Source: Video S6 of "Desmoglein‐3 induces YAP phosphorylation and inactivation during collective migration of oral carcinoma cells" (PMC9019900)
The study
The authors use human oral keratinocyte and oral squamous carcinoma cell lines to examine the Hippo-YAP pathway, the desmosomal cadherin desmoglein-3 (DSG3), and how they relate to cell migration.

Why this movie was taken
It is one of a pair of scratch wounding assays. The cells are H413, a human buccal carcinoma line, stably transduced with full-length human DSG3 carrying a Myc tag (hDsg3.myc); the companion movie shows the empty-vector control line. Cells were seeded at confluent density overnight, treated with mitomycin C (10 µg/ml, 3 h) to rule out an effect of proliferation, scratched, and filmed from 4 h later. One transmitted-light field, no fluorescent marker; the cell-free scratch lies between two cell sheets, left and right. Stated interval 20 min for 15 h, played at 5 frames per second; the file has 51 frames, slightly more than that implies. No clock or scale bar is printed.

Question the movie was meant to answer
How do the sheets of DSG3-overexpressing cells behave at the edges of a scratch over time, for comparison with control cells?

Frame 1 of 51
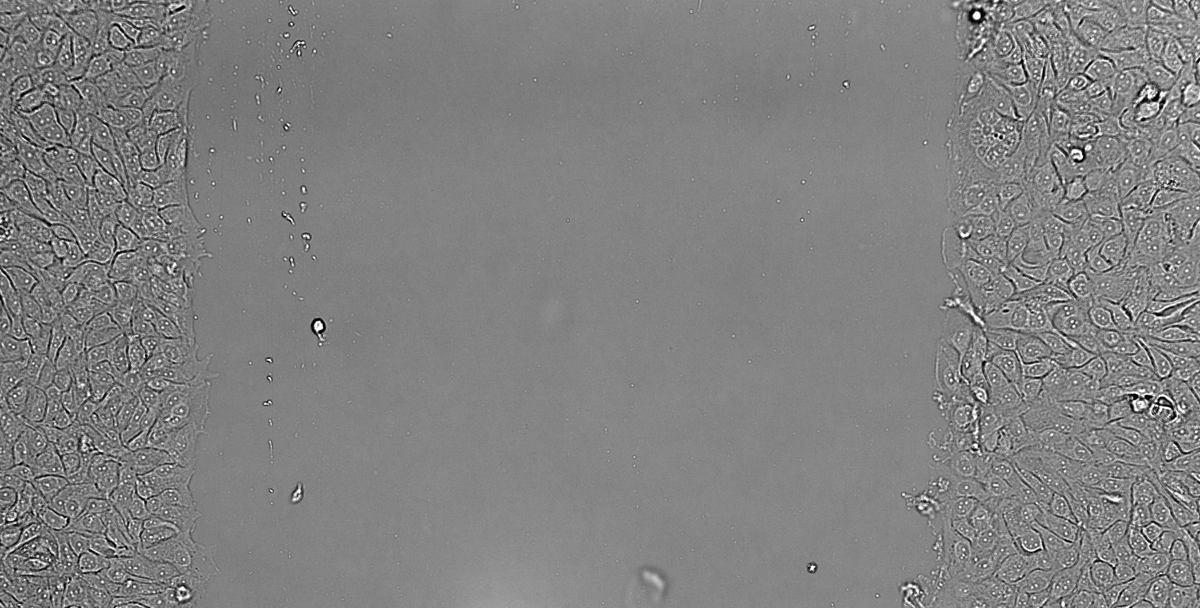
Two sheets of H413 oral carcinoma cells face each other across a strip of bare substrate where the scratch removed their neighbours. These epithelial cells hold together through adherens junctions and desmosomes, where DSG3 binds across the gap between cells and links, through plakoglobin and plakophilins, to the keratin network; here the cells carry extra Myc-tagged DSG3. In other epithelia, losing neighbours frees an edge, and margin cells respond through Rac-driven actin assembly, pushing out lamellipodia and pulling followers along through their junctions. Crowding and junctional tension also feed into Hippo-YAP signalling. Mitomycin C cross-links DNA and blocks division, so any advance should come from spreading and migration. The test is whether sheets with more DSG3 advance together, hold back or shed cells.

Filming starts 4 h after wounding, so the early response has already happened. Behind the margins the cells are packed and polygonal, with distinct nuclei and nucleoli, as in an intact monolayer. Many margin cells have already spread a thin, organelle-poor apron onto the substrate, probably lamellipodia, yet both fronts are still fairly straight and no cell has clearly left its sheet. Damaged material still clings to the right margin, where one very large cell appears multinucleate or vacuolated.

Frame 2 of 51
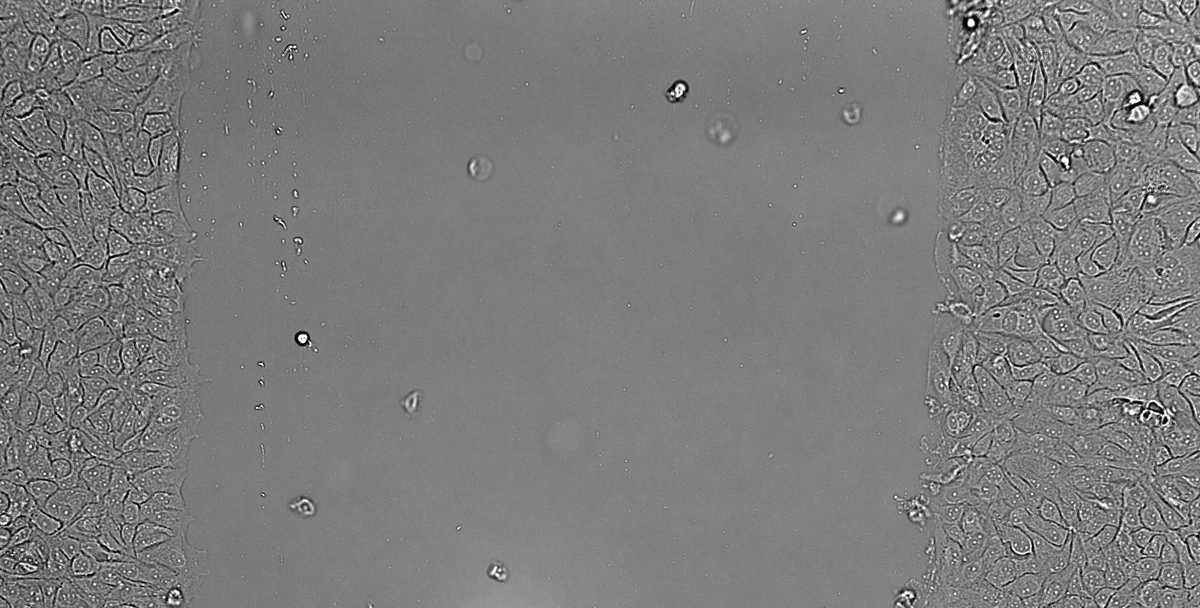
The sheets have not measurably advanced in these 20 minutes. Both margins shifted the same way and by about the same amount as the debris stuck to the bare substrate, so this is field drift, not migration. Margin cells still hold their thin aprons against the substrate, and behind them the same cells keep the same neighbours, including the very large cell on the right. That fits a cohesive epithelium whose junctions are not being rearranged quickly, although one interval cannot say whether extra DSG3 is responsible.

The new rounded bodies over the gap are at different focal heights and have no spread contact with the substrate. They are probably dead or detached cells and fragments drifting in the medium, not cells migrating out of the sheets; their origin cannot be traced. On the right margin, a strand of damaged material has changed from a straight rod to a loop, probably a loosely tethered cell remnant collapsing or being moved by its neighbours.

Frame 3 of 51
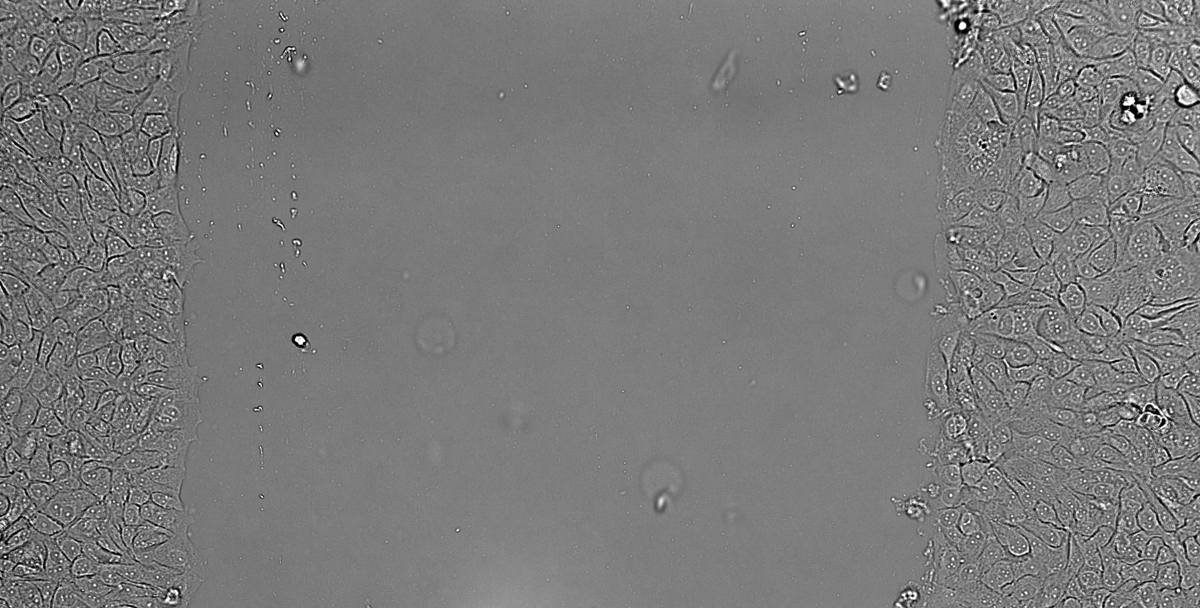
The sheets are still holding position. Relative to debris fixed on the substrate, neither front has gained measurable ground, although margin cells keep their thin aprons spread and the very large cell stays in place. Behind the right margin the monolayer is busier: some cell outlines and the dark clefts between cells have changed, and one border now carries a pale flap, yet neighbours mostly stay together. Such local remodelling could reflect actomyosin tension and protrusion acting on junctions that hold; whether extra DSG3 contributes cannot be judged without the control.

Deeper in that sheet, a refractile body that had two lobes now has three or more, with small blebs. It may be a cell in late, perhaps uneven, cytokinesis, or a dying cell fragmenting after mitomycin C damage; a single interval cannot separate the two. No hole has opened around it. The looped strand has collapsed into a smaller ring lying over the margin cells, so the sheet has not yet cleared this remnant. The floating bodies have all been displaced or replaced, confirming that they are not migrating cells.

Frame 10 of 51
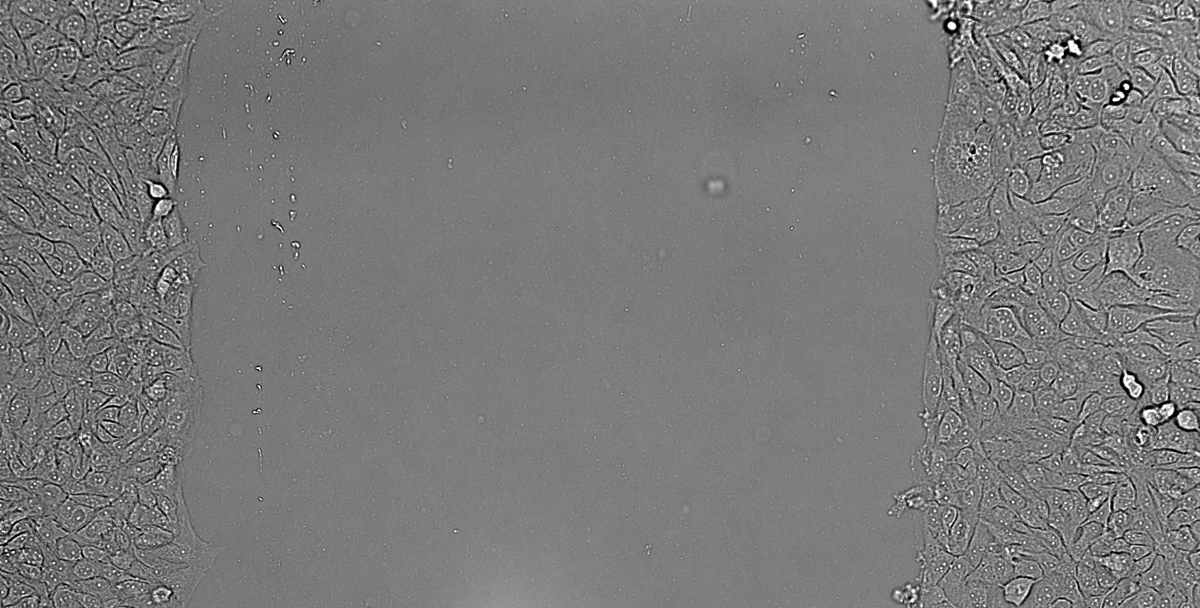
Several cells in both sheets round up and then become pairs, so some H413 cells are still dividing; at least eight do so in these 140 min. Near the left margin, one cell retracts, becomes a bright sphere and then a doublet within about 40 min and is now two bodies, while an earlier pair just below it is already flattening. In the right sheet another cell takes about 80 min from first retraction to pair. Blebbing as the pair forms is common at cytokinesis. This corrects my reading that mitomycin C had excluded division. Probably these cells had already replicated their DNA or escaped checkpoint arrest; without a DNA marker I cannot say whether the daughters are viable.

The blebbing cluster noted earlier has a mixed fate. Two paler lobes flatten into the sheet, while a dark-edged third condenses and never respreads, so this was probably an uneven division in which one product died.

Dividing cells open no lasting holes, suggesting that neighbours keep their junctions. Against fixed debris, the fronts have gained very little, mainly through a broader lamellipodial tongue low on the left margin. No cell has left its sheet.

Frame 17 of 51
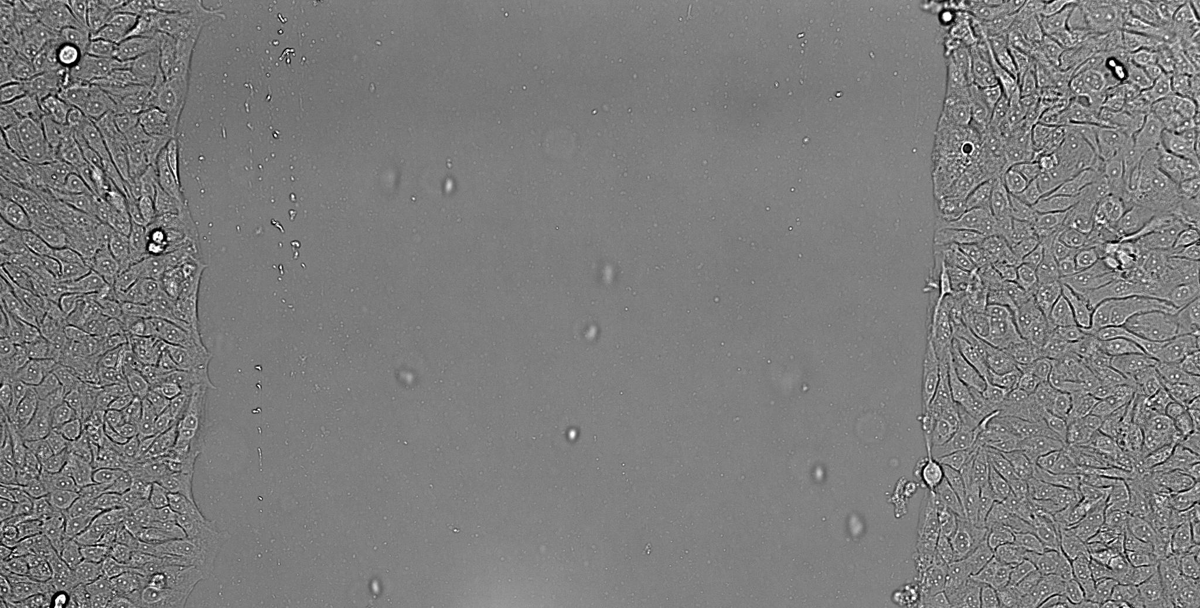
Some H413 cells now divide slowly or abnormally. Deep in the right sheet, one cell pulls in its extensions, stays spherical for about an hour, breaks within 20 min into about four lobes and is already starting to flatten. Four lobes rather than two suggest a delayed mitosis ending in multipolar cytokinesis, probably from mitomycin C damage, although blebbing before death is possible; without a DNA marker I cannot tell which. In the upper left sheet, another cell has been round for about an hour and has not divided. By contrast, a cell by the left margin rounds and becomes a doublet within about 60 min, and earlier pairs flatten back into both sheets.

The very large cell keeps its position while a dark, round inclusion enlarges, probably a vacuole or engulfed material.

Over 140 min the left front gains only slightly, through small pointed aprons separated by concave arcs, perhaps held by actin tension; the right front barely moves. A right-margin cell has just rounded on thin attachments but remains in place. No cell migrates free.

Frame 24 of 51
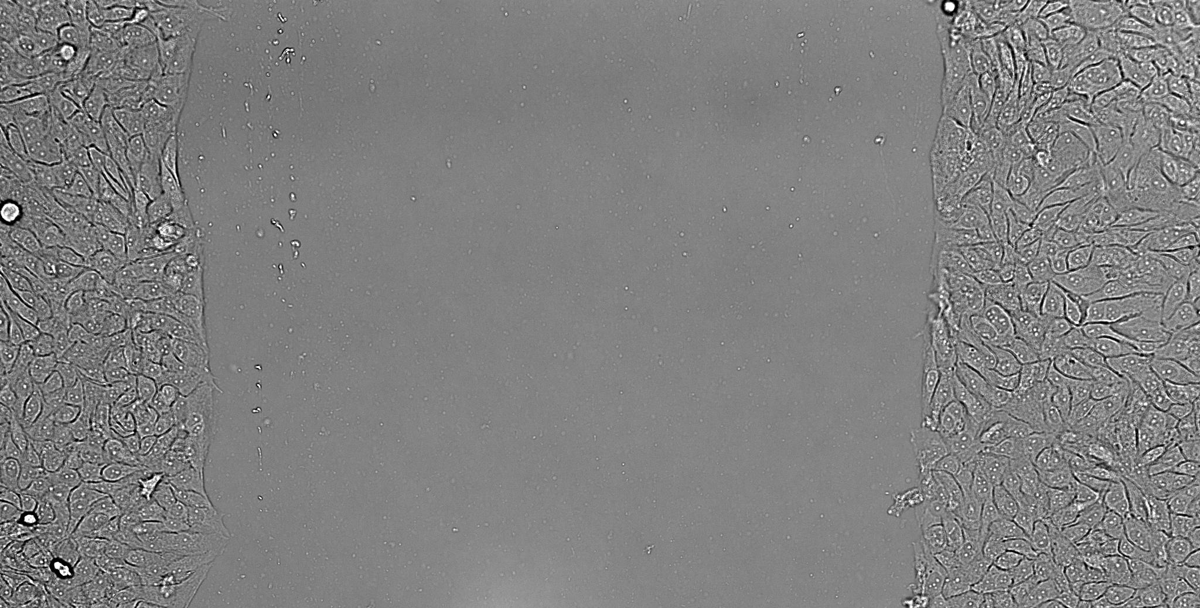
The margin cell that had rounded on the right completes division while staying in the sheet: about 40 min later it is a doublet, which then flattens against its neighbours. In the upper left sheet, the cell already round for an hour becomes a blebbing pair about 100 min after rounding, and one daughter has spread while the other is still compact, so a long rounded phase does not by itself mean death. The lobed cell deep in the right sheet settles within 40 min into three or four small flat compartments, whose borders then fade. That favours a multipolar division, perhaps with products fusing again, over death. The doublet at the left margin instead merges into one rough, compact mass, perhaps failed cytokinesis.

Corpses also lie on the left sheet. A lobed body rests on intact cells in a single frame, another condenses nearby and does not respread, and a third, farther back, begins to shift over its neighbours, so these are probably dead cells, at least partly detached. A newly rounded cell stays spherical for about an hour, and another has just contracted into an angular form whose outcome is unclear. The very large cell's inclusion shrinks to a small dark spot, perhaps through degradation or release.

The left front creeps forward as aprons partly fill its concave arcs, while the right barely moves. Division and loss are thus absorbed locally, with both edges still intact.

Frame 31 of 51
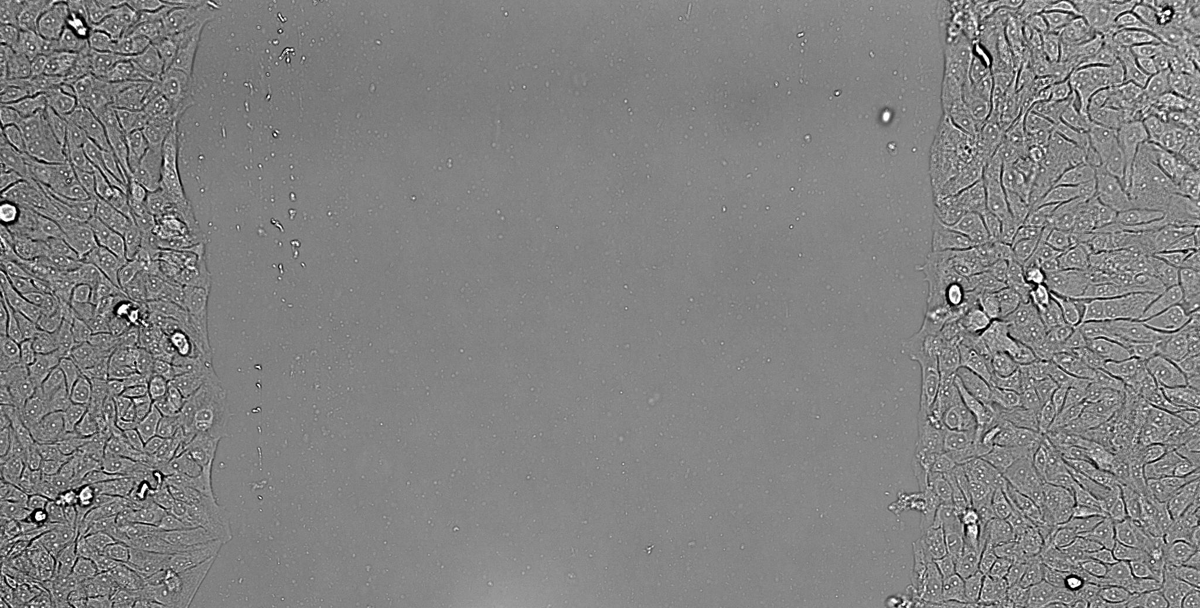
A new cluster of H413 cells enters division in both sheets after a quieter hour, so mitomycin C still has not stopped proliferation, about 14 h after wounding. Low in the left sheet, and again in the right, a sphere becomes a doublet within about 20 min, then starts losing its roundness. Delayed cells recovering from damage could bunch like this, but so could chance.

Other cells fare differently. The angular cell in the left sheet narrows, curls and condenses without dividing, probably dying, while a sphere farther from the wound has now stayed round for more than 3 h, suggesting mitotic arrest or a very slow mitosis. A dark, two-lobed body moves over the left sheet by about two cell widths in one interval, so it is probably a loose corpse rather than a dividing pair. Another left-sheet sphere has just become irregularly lobed, which could be cytokinesis or blebbing. Near the right margin, a cell contracts into a pale star, perhaps still tethered by junctions.

Small aprons extend slightly from the left front and now locally from the right, near the rounding cells. Neither sheet opens or releases a migrating cell, consistent with strong cohesion, though DSG3's contribution needs the control.

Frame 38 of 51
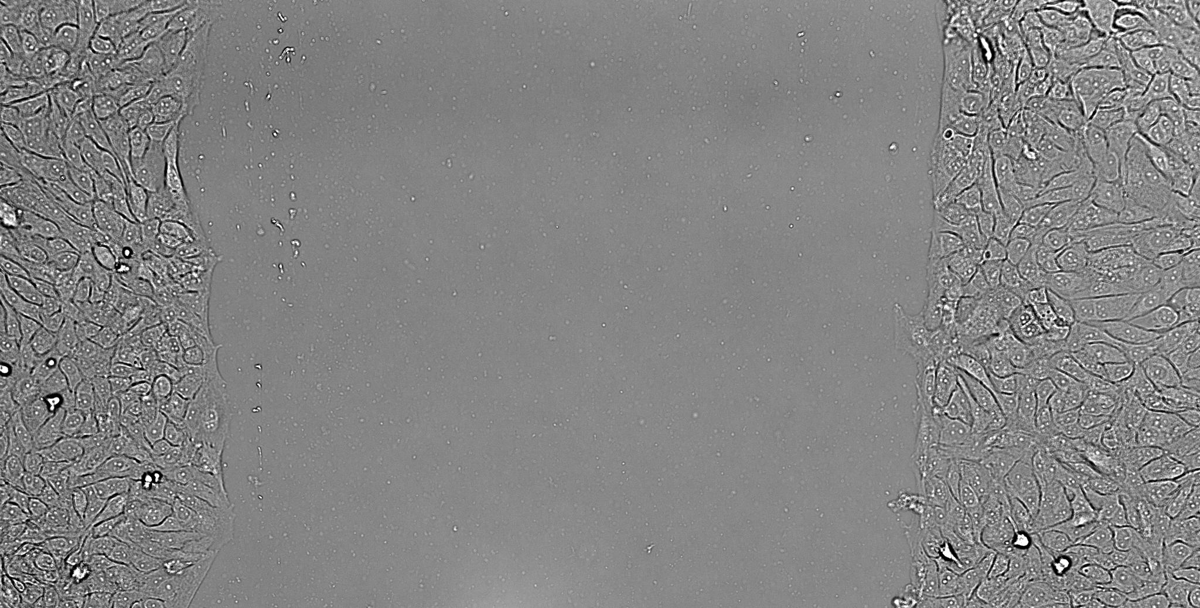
The dividing cluster resolves mostly by respreading. The lobed left-sheet sphere separates and flattens within about an hour, so that was cytokinesis, and a further cell between it and the margin rounds, divides and flattens in these 140 min. The sphere deeper in that sheet, round for nearly 4 h, at last becomes two bodies, blebs and is only now losing its brightness, which suggests severe mitotic delay rather than death. A right-margin cell also divides and respreads, and the pale star beside it relaxes into the sheet.

Damage continues alongside. The curled left-sheet cell stays condensed, while a compact body nearby leaves its place, and similar fragments appear elsewhere over the sheet, probably a detached corpse. No hole remains, so neighbours probably sealed beneath it. Low in the right sheet, other cells contract without respreading. Behind the right margin, adjoining cells, perhaps including recent daughters, shrink apart and fill with dark vacuoles within the last 20 min, probably injured.

A dark round body grows at the border between the very large cell and its neighbour, away from the earlier inclusion, which persists only as specks; it may be engulfed debris or a gap between the cells.

An apron now extends from the right margin beside the recent divisions, and small points persist on the left. Daughter respreading may push locally, but neither sheet advances broadly or releases a migrating cell.

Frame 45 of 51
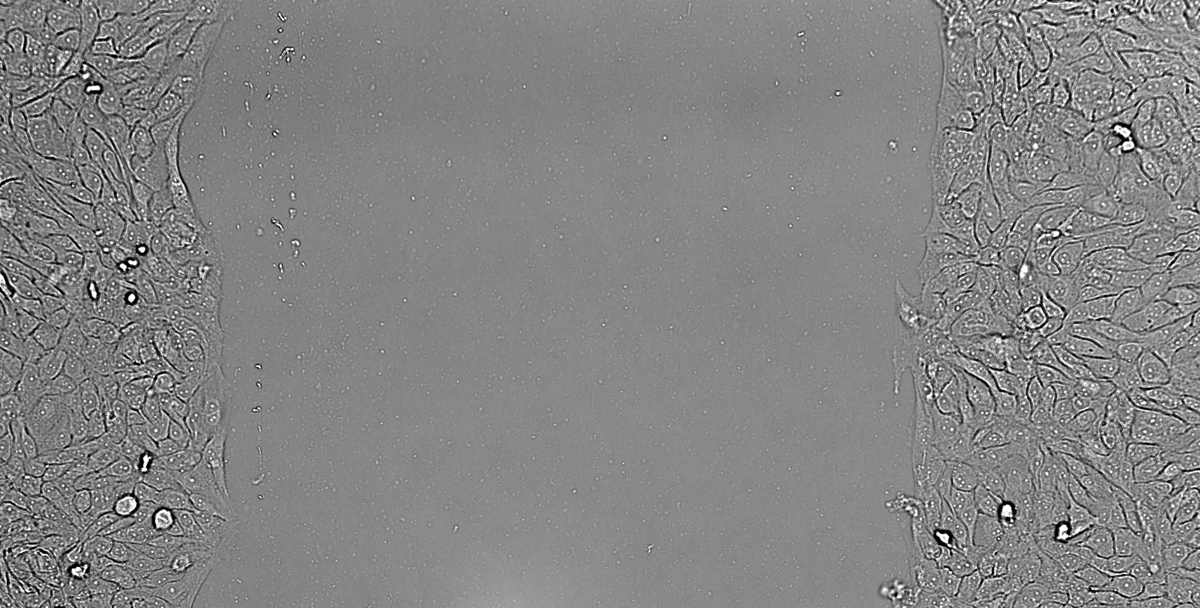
The right front makes its clearest local gain: a margin cell beside the recent divisions moves its body into the apron and sends a thin point along the edge, still joined at its rear. This is the nearest thing yet to a leader cell, but neighbours on either side barely follow. The left front creeps ahead at its upper end, while its small points retract into a smoother contour, perhaps through actin tension. Both margins stay continuous, so cohesion holds, though DSG3's part still needs the control.

Deep in the right sheet, one cell retracts into a sphere and becomes a doublet about an hour later. Two neighbours low in the left sheet gradually round and remain undivided, probably entering mitosis late.

The curled left-sheet cell balls up and shifts by about half a cell width without leaving a visible hole, as expected if a dead cell is losing its attachments. Contracted cells low in the right sheet still do not respread, and by the end two of them start to shift over their neighbours. The dark body at the very large cell's border shrinks away.

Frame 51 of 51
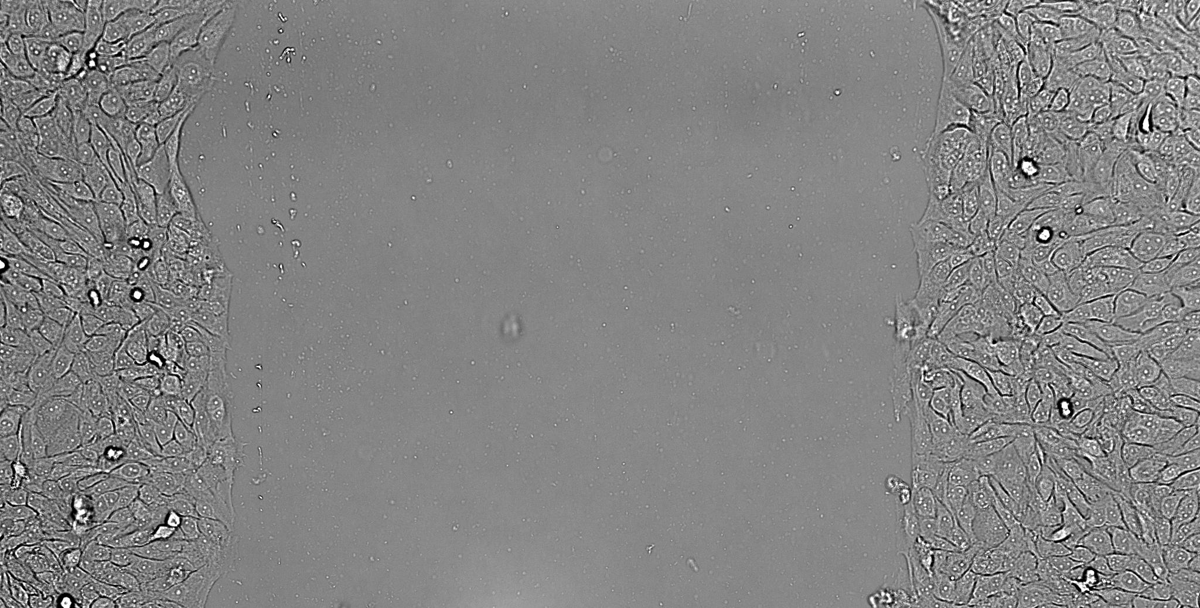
The leader-like advance on the right does not last. That margin cell stretches along the edge for over an hour, then within the last 20 min its body turns compact and ruffled and the point above it pulls back, leaving only part of its apron. Attachment to neighbours that did not follow may have recoiled it, though early rounding or damage would look similar.

The contracted bodies low in the right sheet come loose and hop across the monolayer by several cell widths between frames, leaving no holes. They are probably extruded corpses, so a dark-edged body seen only once should not be counted as a division. Of the two round left-sheet neighbours, one becomes lobed and flattens within about an hour; the other blebs, then forms two unequal bodies, perhaps a troubled cytokinesis.

Both fronts creep slightly, and the scratch ends wide open with continuous margins. That fits cohesive, weakly migratory sheets; only the control can show whether DSG3 restrains or assists them.

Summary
H413 carcinoma cells in two sheets hold their neighbours through intercellular junctions, probably including DSG3-containing desmosomes, while their margins probe bare substrate. From the first frame, 4 h after wounding, margin cells carry thin aprons, probably lamellipodia, but neither front measurably gains ground in the first 40 min. Over the nominal 16.7 h of filming, the left front gains a little under one cell width and the right about half, measured against fixed debris. The scratch narrows by about 7%.

Advance comes through small aprons and points that form and retract. Around 12 to 15 h, a right-margin cell moves into its apron like a leader, but neighbours do not follow and it compacts by the end.

Behind the edges, cells divide during the first 3 h and in another cluster around 9 to 12 h despite mitomycin C, and most daughters respread. Some mitoses are slow or abnormal: one cell stays round for nearly 4 h, another splits into about four lobes. Other cells condense, and from about 7 h bodies shift over the sheets, probably extruded corpses. Both sheets stay continuous.

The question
The sheets behave as cohesive, weakly migratory epithelia. Their margins protrude locally and creep forward, unevenly and more on the left, without releasing a migrating cell or closing the scratch. Frames 3, 24, 38 and 51 show this best, with fixed debris as reference; frame 1 must be corrected for field drift.

In the companion empty-vector movie, over the same number of frames, the scratch narrows by more than a quarter. Its fronts gain roughly three times as much on the left and six on the right, and multicellular fingers follow leading cells. In this pair, the DSG3-overexpressing sheets therefore advance less and keep straighter edges, which fits DSG3 restraining collective advance. Cause remains unproven: there is one field per line, no label, a missed first 4 h, and streaked residue on the control substrate where its right front advances most. Earlier work is mixed: in A431 cells extra DSG3 increased protrusions, with no clear change in single-cell migration but faster scratch closure in an earlier assay [PMC4022105]. DSG3 can hold phospho-YAP at the cell surface [PMC10208081], a possible link that neither movie reports.

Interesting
Division persists after mitomycin C: repeated rounding, doublets and respreading show it, so proliferation is reduced at most. I am confident of division, not of its rate or the daughters' health; the long rounding and the four-lobed division suggest damage. Track nuclei with H2B-GFP, measure EdU uptake and γH2AX, and compare treated with untreated sheets.

A concave arc high on the left edge does not advance at all, with elongated margin cells lying along it from the first frame to the last, while neighbouring edge moves ahead. A tensed actin cable may pin it. I am confident of the uneven advance, moderately unsure of the cause. Image LifeAct and myosin, cut the edge by laser and watch recoil, and inhibit ROCK.

Condensed bodies leave the sheets without lasting holes, suggesting that neighbours seal beneath dying cells. Death is probable and sealing is inferred; some bodies may have settled from the medium. Combine a caspase-3/7 reporter with labelled membranes and confocal side views, then repeat with DSG3 depleted.

